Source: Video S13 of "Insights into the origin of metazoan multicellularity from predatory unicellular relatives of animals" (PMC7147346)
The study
The authors describe the cell forms, ultrastructure and life cycles of three newly found single-celled holozoans, Syssomonas multiformis and two Pigoraptor species, from freshwater samples in Vietnam and Chile, and use them to discuss ideas about the origin of animals.

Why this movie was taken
It is part of the live description of Syssomonas multiformis (clone Colp-12, no genetic modification), here in rich culture at the bottom of a Petri dish. Clonal cultures were kept with the flagellate Parabodo caudatus and Pseudomonas fluorescens bacteria and observed at about 22 °C. Imaging is differential interference contrast with a 63x water immersion objective and an analog video camera; there is no fluorescent marker, so colour carries no information. Single panel with black side borders. No clock or scale bar is visible in the supplied frames; swimming Syssomonas cells are 7–14 µm across. Frame interval is not stated, many frames are repeats, and the first and last views differ, so there may be more than one shot.

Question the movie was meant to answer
How do Syssomonas cells in rich culture behave towards one another, and do their contacts, shape or number change over time?

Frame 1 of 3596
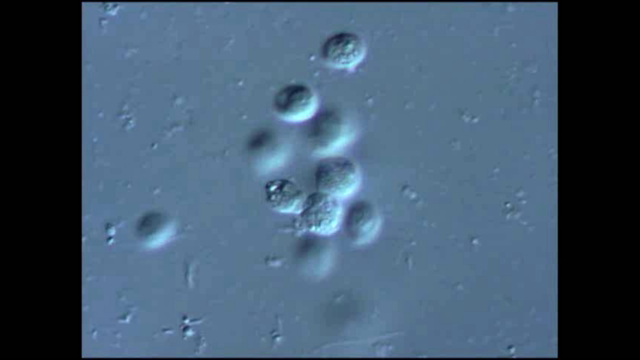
Syssomonas multiformis is a single-celled relative of animals, filmed here where well-fed cells settle on the dish floor. Other work describes it as a predator of other flagellates such as Parabodo, swimming with one posterior flagellum but also able to become amoeboid, extend thin filopodia or round up into a cyst. Cells of this kind can meet, stick, feed on the same prey, fuse or divide, and the movie asks which of these happens in a crowd. Cell number and the borders between neighbours will help separate these possibilities.

At the start, roughly ten rounded cells form a loose, three-dimensional gathering, several lying above or below the focal plane, with one cell well apart. At its centre three cells appear to touch but keep separate outlines, so this looks like contact between individuals rather than a shared cytoplasm, although overlap in depth could mimic some contacts. Their cytoplasm is granular, and one holds strongly refractile inclusions, probably food vacuoles or reserves from recent feeding. The lowest of the three has an irregular edge with fine material beside it, which could be short protrusions or attached bacteria. A single frame cannot tell whether the cells gathered by adhesion, by shared food or by division.

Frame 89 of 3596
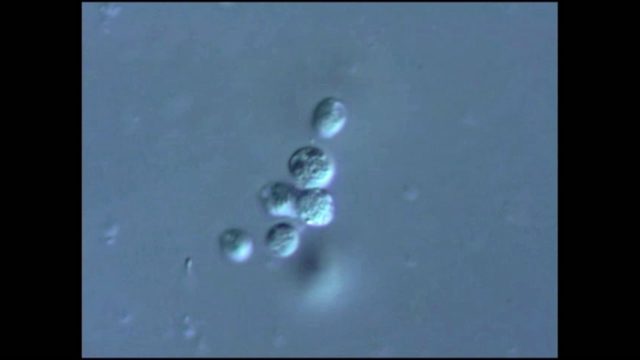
Two behaviours now separate: three cells stay attached to one another while the others swim past. The trio keeps its arrangement and its three outlines throughout, whereas its neighbours change places within a few frames, and some leave while others arrive. This corrects the first note: most of the "gathering" was passing swimmers, and only the trio is a persistent group. Swimmers approach it closely, but none seen so far clearly joins.

Contact that outlasts this traffic favours real adhesion over overlap in depth, probably through sticky surfaces or short protrusions. There is no sign of fusion, since the boundaries stay distinct, nor of division, since no cell furrows. The trio stays fairly sharp when focus rises above the floor debris, so it extends upward rather than lying flat. The coarser inclusions now visible in its upper cell may simply reflect the new focal plane or rotation. A scale bar shown briefly puts that cell at about 15 µm, perhaps well fed.

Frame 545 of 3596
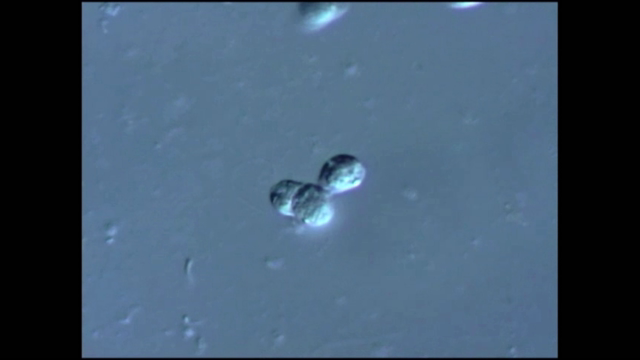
The cells are exchanging partners: two stay firmly joined while the third member changes. The large upper cell has gone, so the earlier "persistent trio" is better described as a persistent pair with looser companions. A cell below the pair took on a teardrop shape, its tapered end and some fine material pointing at the pair and a flagellum trailing outward. It then drifted out of focus and is no longer distinguishable. Meanwhile another cell settled on the opposite side and now touches the pair with its slightly narrowed side, though I cannot be sure it is the same individual throughout.

The tapering suggests attachment at a small sticky patch or short protrusion opposite the flagellum, weak enough for a beating flagellum to break. Shared food at the contact is another possibility, but no prey is identifiable. The pair now overlaps more, probably because it turned; its boundary persists, so nothing supports fusion.

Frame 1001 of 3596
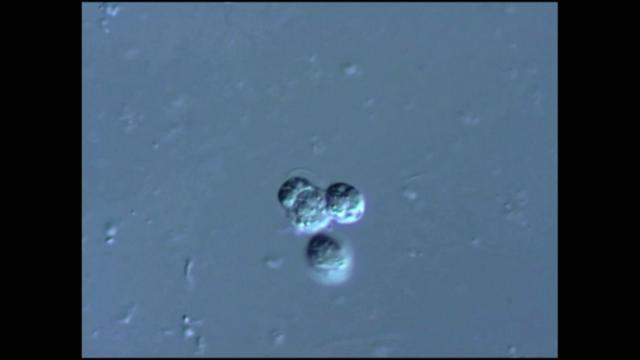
The pair is now drawn more closely together, and the authors' on-screen label calls this "merging of the cells". That weakens my earlier statement that nothing supports fusion. The left cell is partly hidden by its partner, yet a sharp curved border still separates them, so fusion has not visibly gone to completion. The membranes may be broadly pressed together or joined over a small area; overlap in depth could look the same, and DIC cannot show whether cytoplasm is shared.

The third cell has held on throughout, first by a narrowed side, then swinging around the pair as a rounder cell, as if its attachment acts like a flexible hinge. A fourth lingered beside them for much of the interval while other swimmers passed. The cell now below the pair may be that one, but its identity and attachment are uncertain. A fine arc beside the left cell is probably a flagellum, suggesting that joined cells can keep theirs.

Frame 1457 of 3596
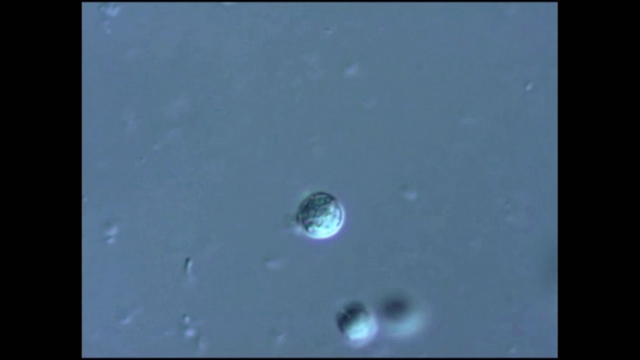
The joined pair has become a single round cell, the strongest evidence yet for fusion. Its two members first settled into one smooth, shared outline with a curved border still inside, and then that border vanished and the body rounded up within a much shorter span than the long contact before it. This is what is expected once membranes open and cortical tension pulls the combined cytoplasm into a sphere. The new cell is about 16 µm wide, a quarter wider than a former partner (about 13 µm), which is what two merged volumes would give.

A pair seen end-on would look no wider than one cell, so this width, together with the lasting round outline, argues against mere overlap. Engulfment of one cell by the other is harder to exclude, because a fine contour runs just inside the margin, and DIC cannot show whether the nuclei or cytoplasm have mixed.

The two other partners stayed round and separate, then left; they are probably the blurred cells nearby. Adhesion therefore need not end in merging. A flagellum extended from the pair earlier, but none is clear on the merged cell.

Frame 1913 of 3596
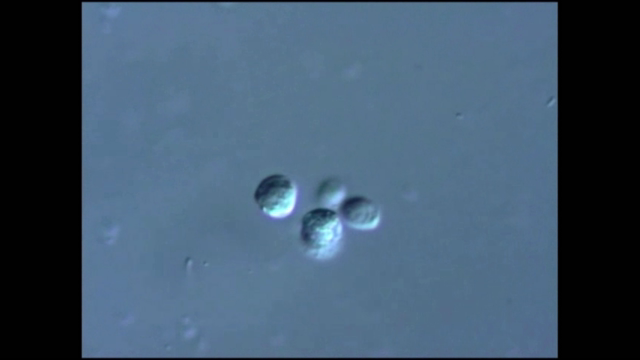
The fused cell now gives rise to a second body, which the authors label "budding of daughter cell". They also label the earlier event "complete fusion", which strengthens that reading over engulfment, though DIC still cannot show whether the nuclei joined. After a spell as one sphere, a thin contour lifts off its margin on the side away from the floor tether and opens into a smooth, crescent-shaped bulge. While it opens, the granular body shrinks from about 16 to 14 µm across, losing roughly a third of its volume if both are spheres. Material is therefore probably passing into the bulge, and a pure focus effect is unlikely because the tether stays at similar focus while the crescent widens.

At higher focus, on the same side, a second body with coarse refractile granules becomes clear, so budding points upward and outward; its neck is not visible. An incompletely merged partner separating again could look the same. A thin arc beside the cell is probably a flagellum, so the merged cell may have kept one after all, and fine material opposite the bulge probably tethers it to the floor.

Of the four cells now gathered, the others are probably visitors, since swimmers keep arriving and leaving.

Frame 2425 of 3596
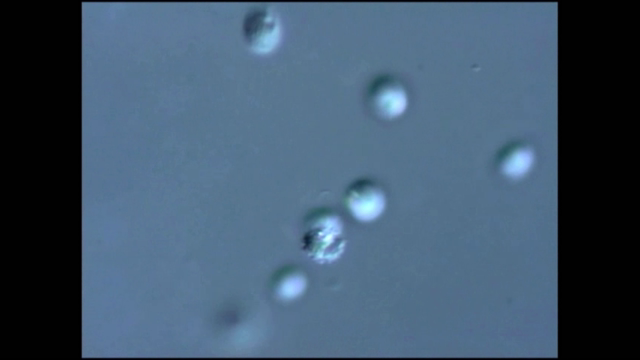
The floor-attached cell still carries the coarsely granular body that the authors call a daughter, and no release is visible. The body comes into focus only above the floor, where an arrow marks it midway and again near the end of the interval, and it now partly overlaps a blurred cell beneath it. When focus drops, the lower cell appears smooth-edged, with fine material probably anchoring it and, through much of the later part, a thin line that is probably its flagellum. The two therefore look stacked, with the daughter tilting to one side.

The daughter is now about as wide as its parent, which itself measures only 13–14 µm across against 16 µm just after fusion. A smaller parent beside an equally large daughter fits the merged cell's volume being shared out between two bodies. The daughter's refractile granules may be reserves or food vacuoles passed into it. The neck is hidden, but the body has stayed on the side where the bulge first emerged, so a different cell stuck on top is possible but less likely.

The neighbours keep changing, and one rested against the parent for a long stretch before leaving, so cells near the pair are better read as visitors than as daughters.

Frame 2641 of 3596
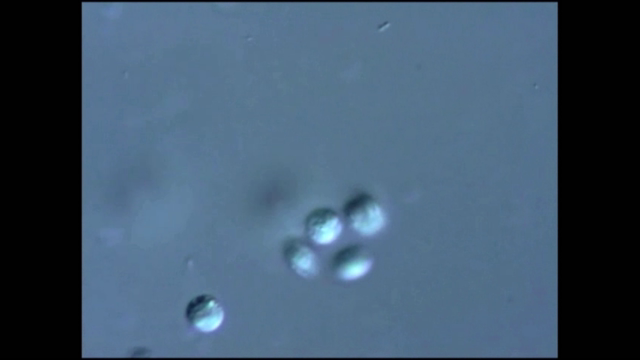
The daughter is now a complete, separately outlined body, so budding has gone beyond a broad connection. The coarsely granular cell moves out from over the parent to nearly the same focal plane and swings around it across a clear gap of about 2–4 µm, staying within one cell-width. It then returns to touch another side of the parent, rises again above the floor, and later shows a gap once more. This leash-like movement suggests a thin stalk, a flagellum or a sticky thread between them, none of which is resolved here. The parent barely moves, so its floor tether probably still holds.

The two are now almost equal, each about 13 µm across, and together they account for roughly the volume of the 16 µm fused cell. That match favours a division of the fused cell over a chance visitor. It does not tell division of one cell from two incompletely merged partners coming apart again.

By the end the parent sits among three close neighbours. One lies where the daughter was just before and is probably that cell, its granules blurred by the lower focus, so it has not swum away. Visitors still come and go, and none visibly fuses.

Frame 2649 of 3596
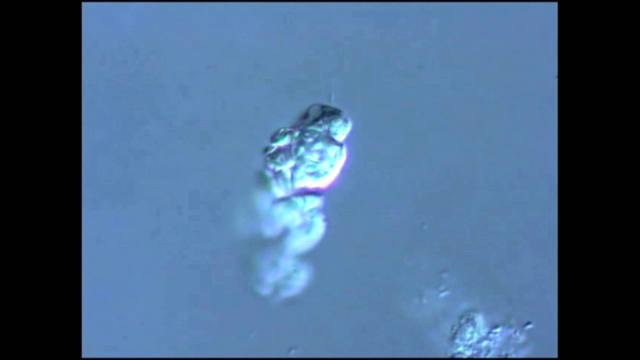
Syssomonas cells now appear as one compact, many-lobed mass instead of loosely touching spheres, but this is a cut to a new shot at a higher enlargement. The mass did not grow from the earlier group within these few frames, and whether the daughter finally swam free stays unresolved.

The mass is about 50 µm long, roughly four widths of one of the earlier partners, and its lower part lies out of focus, so it is three-dimensional. Its largest lobe, close to 20 µm across, is wider than any earlier cell and has a coarse, folded interior with few clear borders, which would suit several cells merged into a shared cytoplasm. Elsewhere a deep cleft crosses the mass and a small rounded lobe bulges from its upper end, so separate cells pressed tightly together, or buds forming, fit equally well. DIC cannot show whether membranes continue through the interior. A faint line above the top could be a flagellum.

No lobe visibly moves or separates yet; detaching lobes would point toward budding, though loosely stuck cells could also leave.

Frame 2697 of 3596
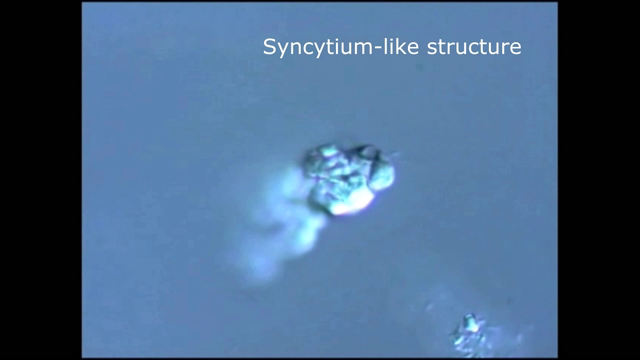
The mass turns as one connected body, so its lobes are firmly joined, and the authors label it a "syncytium-like structure", meaning many nuclei in one cytoplasm. It hardly moves at first, then swings clockwise while the debris on the floor stays in place. The lobes broadly keep their order, and none detaches. The lower lobes blur further as focus changes, and probably as the mass tilts.

Fine threads project from the upper end, one short and one longer and pointing outward, probably flagella. If both are real, more than one cell contributed to this end, and merged or attached cells can keep their flagella. Their beating could turn the mass, but currents or a loose floor attachment could too.

The end lobe now stands out as a rounded body behind a sharp border, and the large lobe shows internal creases. Such borders fit tightly stuck cells or a forming bud as well as partial fusion; DIC shows neither nuclei nor continuous cytoplasm, so "syncytium-like" remains an interpretation.

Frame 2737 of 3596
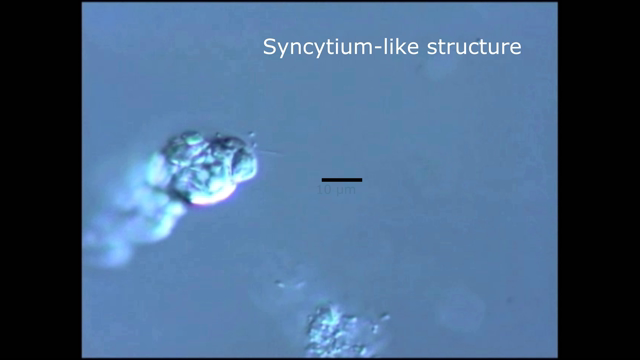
The syncytium-like mass holds its form, with no lobe detaching or visibly merging, and its earlier turning has stopped. Its shift across the view is a stage movement, since the floor debris moves equally.

A small focus change brings out several rounded lobes in the lower part, so the mass is knobbly throughout rather than one large body with a smooth tail. By the scale bar it spans at least 50 µm, several swimming cells long. The end lobe, roughly 6–8 µm across, is about the size of a small single cell, and its sharp border persists. That suits a forming bud or an incompletely merged cell, but also one merely stuck on.

A fine thread, with about 6–8 µm of it in focus, still extends from this lobe and is probably a flagellum. It stays nearly straight without an obvious beat, which weakens the idea that flagella turned the mass. The shorter projection beside it now shows mainly as specks. These could be attached bacteria, but they sit where the projection stood and may be a second flagellum seen nearly end-on as it crosses the focal plane.

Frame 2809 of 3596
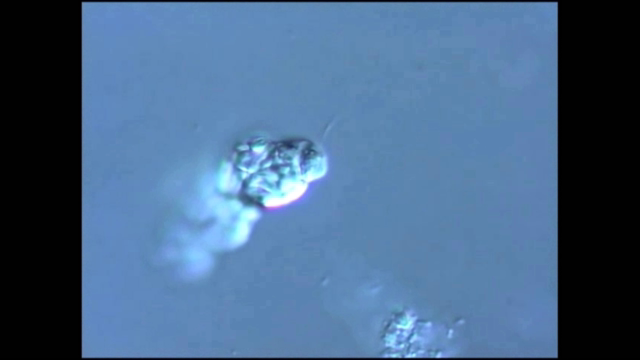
The syncytium-like mass stays intact and probably carries two flagella at its end lobe. A straight thread first points outward and then drops from view. After that, a steeper thread, angled away from the floor-facing tail of the mass, stands beside the lobe and ends slightly curved. This steep thread rises from the place where the specks had been, and the specks return there between its appearances. They are therefore more likely the same flagellum crossing the focal plane end-on than bacteria. A faint second arc accompanies it once, which also favours two flagella over a single one swinging between the two directions. The changing direction and apparent length suggest slow movement, although small focus changes contribute, and no rapid beat is visible.

Neither flagellum visibly turns or propels the mass, whose shift again matches that of the floor debris. They are probably too weak against a body this large, or the mass is anchored below.

The far end is now in view, giving a length of about 50 µm. The lobes keep their order, and the end lobe keeps its notch and border, so neither budding nor further fusion advances visibly.

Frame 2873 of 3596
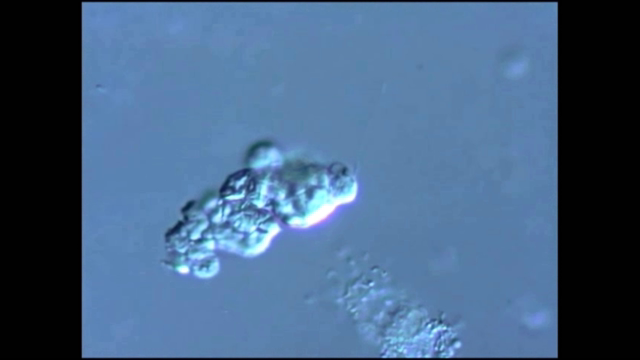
The syncytium-like mass rocks as one connected body: it swings clockwise, pauses, then swings back, while the floor debris stays put. This corrects my last note's suggestion that nothing turns it. Its large lobe, cleft and end lobe keep their order, so they are firmly joined, and the return swing suggests a flexible tether below. A long flagellum is seen again on the end lobe during the pause, but slow water movement could also drive the rocking.

When focus drops toward the floor, the tail resolves into several bulging lobes packed with coarse, angular inclusions, perhaps food vacuoles or reserves. Borders between these lobes are incomplete, which suits partial fusion, though tightly packed cells would look similar in DIC.

Two small round bodies, smoother than the rest, also become clear, one at the tail's tip and one on the flank. They could be buds, unfused cells or, for the flank body, a visitor. Because they appear with the focus change, I cannot say they have just formed, and none is seen to detach.

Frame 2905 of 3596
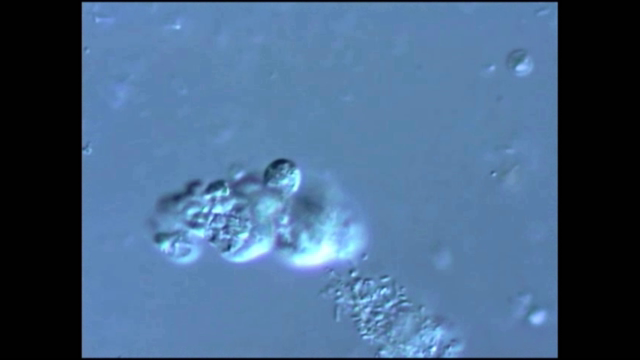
The syncytium-like mass swings clockwise again and carries its round flank body with it, so that body is attached, or at least moves as part of the mass. This weakens my earlier "visitor" reading. The body keeps its place beside the junction of the large and middle lobes, while the floor debris and a distant cell barely move.

As focus drops toward the floor, the flank body sharpens into a sphere about 8 µm across with fine granules and a complete outline, the size of a small single cell. It could be a bud on a hidden neck or an unfused cell stuck on. It looks about the same size throughout, so there is no sign of active budding.

The middle lobe briefly shows a rounded outline about 15 µm wide, packed with angular inclusions and separated from the large lobe by a deep cleft. It therefore keeps much of a single cell's shape, favouring partial fusion or tight adhesion over complete merging. Nothing detaches.

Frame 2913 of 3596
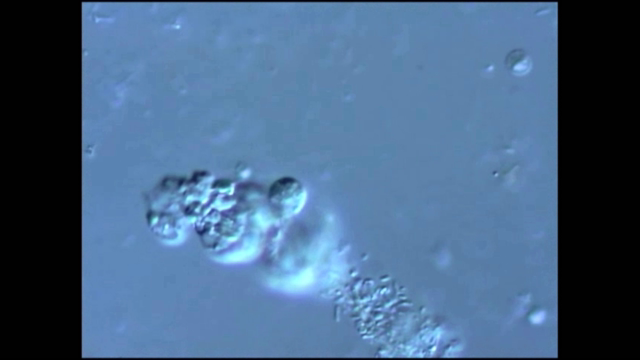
The syncytium-like mass swings about another 20° clockwise as nearly a rigid body, so its lobes and the round flank body are held firmly enough that none lags behind. The flank body keeps its distance from the middle lobe while the debris and the distant cell stay put, which further supports real attachment. Its outline remains round and its size unchanged, so there is still no sign of active budding or merging.

The swing turns about a point near the middle lobe, with the tail rising in the view as the large lobe drops beside the floor debris. A tether probably lies beneath that region rather than at the tail's tip, although slow flow acting on an unattached mass could pivot it similarly.

The tail comes into better focus as separate rounded lobes, and the middle lobe's inclusions appear as angular bodies roughly 3 µm across, probably food vacuoles or reserves. The deep cleft beside the large lobe persists, so complete merging has not occurred there, and nothing detaches.

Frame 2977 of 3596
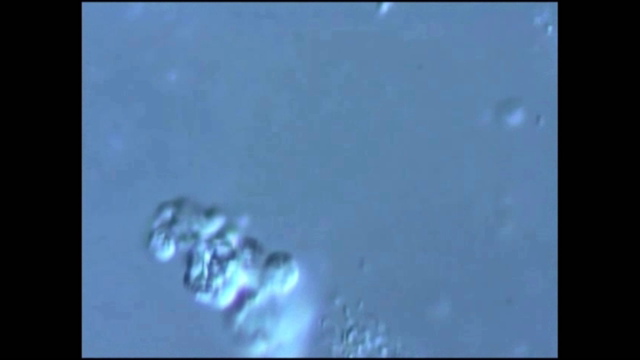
The syncytium-like mass keeps rocking on its probable tether with no lobe detaching or visibly merging. It swings clockwise, holds nearly still, turns back slightly, then swings clockwise again, ending about 25° from where it began. The final downward shift is partly stage movement, since the debris and distant cell shift too, but the flank body drops farther than they do while the tail drops less, so the mass itself has turned.

During the pause, the end lobe reappears as a small rounded body on the large lobe, behind the same border as before, so it has neither pinched off nor been absorbed. As the mass turns back, a coarsely granular lobe sharpens between the middle lobe and flank body while the flank body blurs, probably because the mass also rolls or focus changes. This neighbour is a likely attachment site for the flank body, although overlap in depth could look similar. A faint arc appears once beyond the tail; it could be a flagellum belonging to a different cell from the end lobe's, but it is too brief to confirm.

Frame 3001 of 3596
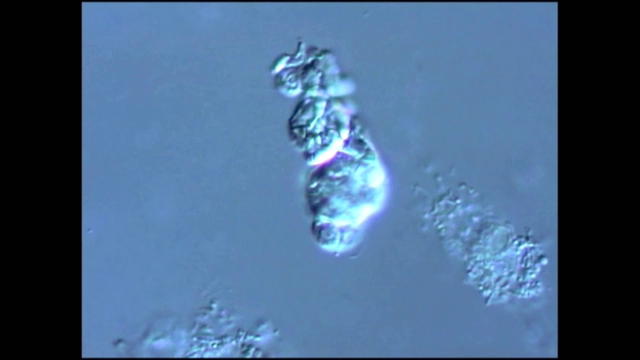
The syncytium-like mass makes its largest swing yet. It turns clockwise by roughly 80°, most of it in one quick phase, then swings back about 50°. The middle lobe stays nearly fixed relative to the distant cell during the quick phase, which supports a tether or pivot beneath it; the later jump across the view is mostly stage movement, since the debris shifts too.

As the mass rolls, a row of small bulges appears along its flank and the tail tip hangs as a hook, so a narrower, perhaps flexible link probably joins it to the rest. Deep clefts separate the tail cluster, middle lobe and large lobe, yet angular lobes bridge the flank between the latter two. This still suits partial fusion or tight adhesion.

The end lobe and the tail-tip body each show a round inner contour, possibly a nucleus or vacuole. A short projection rises from the tail, perhaps a flagellum. The flank body swings along, but is finally hard to distinguish beside the large lobe; no release is visible.

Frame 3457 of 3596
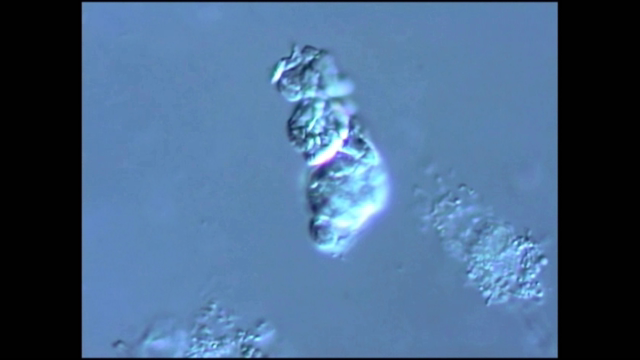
The syncytium-like mass has stopped swinging, and the authors now label "budding of daughter cell" on the underside of its large lobe. The labelled daughter is a rounded, finely granular body, roughly 8–10 µm across. It emerges only when focus drops to the bacteria on the floor and the large lobe blurs, so the bud probably points downward. It could be the earlier flank body rolled underneath, given its similar size and texture. If so, my doubt about that body budding needs softening, though no neck or growth is visible and an attached single cell would look the same.

At higher focus the large lobe sharpens while the middle lobe and tail blur, so those lie nearer the floor, which fits a tether beneath the middle lobe. The large lobe is coarsely folded without complete internal borders, but its cleft and the end lobe's border persist. A faint line beside the end lobe may be its flagellum. A swimmer passes without joining, and when focus returns the lobes are arranged as before, with no daughter seen to detach.

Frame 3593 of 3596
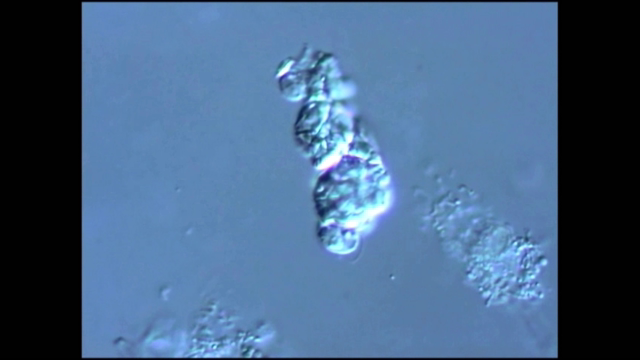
The syncytium-like mass ends the movie intact, with no lobe released or absorbed, so any budding or further fusion is slower than this interval or has paused. It tilts or rolls slightly while the floor debris stays put, and most other changes follow focus.

When focus rises, the large lobe resolves into many coarse, rounded compartments. These could be food vacuoles and reserves in shared cytoplasm or small cells packed together. The end lobe stands out as a nearly complete sphere, looking wider than my earlier 6–8 µm, probably because it is better seen. The fine curved line beside it is probably its flagellum, now bent around the lobe. The tail-tip body also looks more distinct, but still touches its neighbours.

The labelled daughter is not clearly recognisable even at lower focus, so its fate stays unresolved. Overall, the cells adhere, exchange partners and sometimes appear to fuse. The fused cell of the first shot later became two similar, separately outlined bodies. Budding from this mass, by contrast, rests on the authors' label alone.

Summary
Well-fed Syssomonas cells behave as motile individuals that can stick together, part again and sometimes apparently fuse. Three cells stayed attached from frames 1 to 89 while swimmers passed. By frame 545 one partner had been replaced, so adhesion is reversible. By frame 1001 the core pair pressed closely together ("merging" in the authors' label). By frame 1457 its internal border had vanished and one larger round cell, about 16 µm across, remained, while other partners left unfused. From about 1560 a crescent-shaped bulge opened on this cell while the cell itself shrank, and the authors label "budding of daughter cell" before 1913. By 2515–2545 the granular daughter lay beside its parent with a clear gap of 2–4 µm and swung around it as if on a thin leash; each was then about 13 µm across. It stayed close to the parent, probably to the end of the shot (2641), and no neck was seen.

A new, more enlarged shot, first seen at frame 2649, shows a different, many-lobed mass about 50 µm long, labelled "syncytium-like". It rocked and swung as a connected body (2697–3001), probably on a tether, and probably carried two flagella at one end. Another bud was labelled by frame 3457, yet no lobe visibly detached or merged by 3593. How the mass formed was not filmed.

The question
The movie answers it largely for one small group. Contacts clearly change: cells adhere, exchange partners and leave (frames 1–1001). Shape and number also change in the core pair, where two cells become one larger sphere between 1001 and 1457. Its width fits two combined volumes, which strongly suggests fusion, although DIC cannot exclude engulfment or show shared cytoplasm or mixed nuclei.

Number then probably rises again: the sphere becomes two similar, separately outlined bodies (about 1560–2545) whose combined volume roughly matches it. This supports division of the fused body, but two incompletely merged partners coming apart would look alike, and the daughter was not seen to swim away. The total count in view only reflects passing swimmers. Frames 2649–3593 show a firmly joined mass with persistent clefts, fitting partial fusion or tight adhesion; budding there rests on the authors' label. Without a stated frame interval, rates cannot be given.

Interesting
1. Fusion seems selective: the core pair merged while other touching partners left (545–1457). Mating type, kinship or physiological state could decide this, or contact time alone. Confidence is moderate for the unequal outcomes and low for selectivity. Mixing differently labelled cells of one clone and of different clones, with membrane, cytoplasmic and DNA dyes, would test it and reveal whether nuclei fuse.

2. Two cells became one and then two again, with nearly equal products (1001–2545). This could be fusion followed by division, or fusion that reverses. Confidence is moderate for the sequence and low for its meaning. Two cytoplasmic and nuclear labels would show whether both products carry mixed contents.

3. The end lobe of the mass keeps a sharp border and probably two flagella (2683–2809, 3593). Joined cells may retain individual structure, or a bud may be building its own flagellum. Confidence is moderate for the flagella and low for their origin. Tubulin, membrane and nuclear staining, plus serial-section electron microscopy, would separate these.

4. The mass pivots near its middle lobe (2913, 3001), suggesting a floor tether that could keep it near food. Confidence is low to moderate, since flow could also turn it. Controlled flow, killed-flagellum controls and side-view imaging would test this.

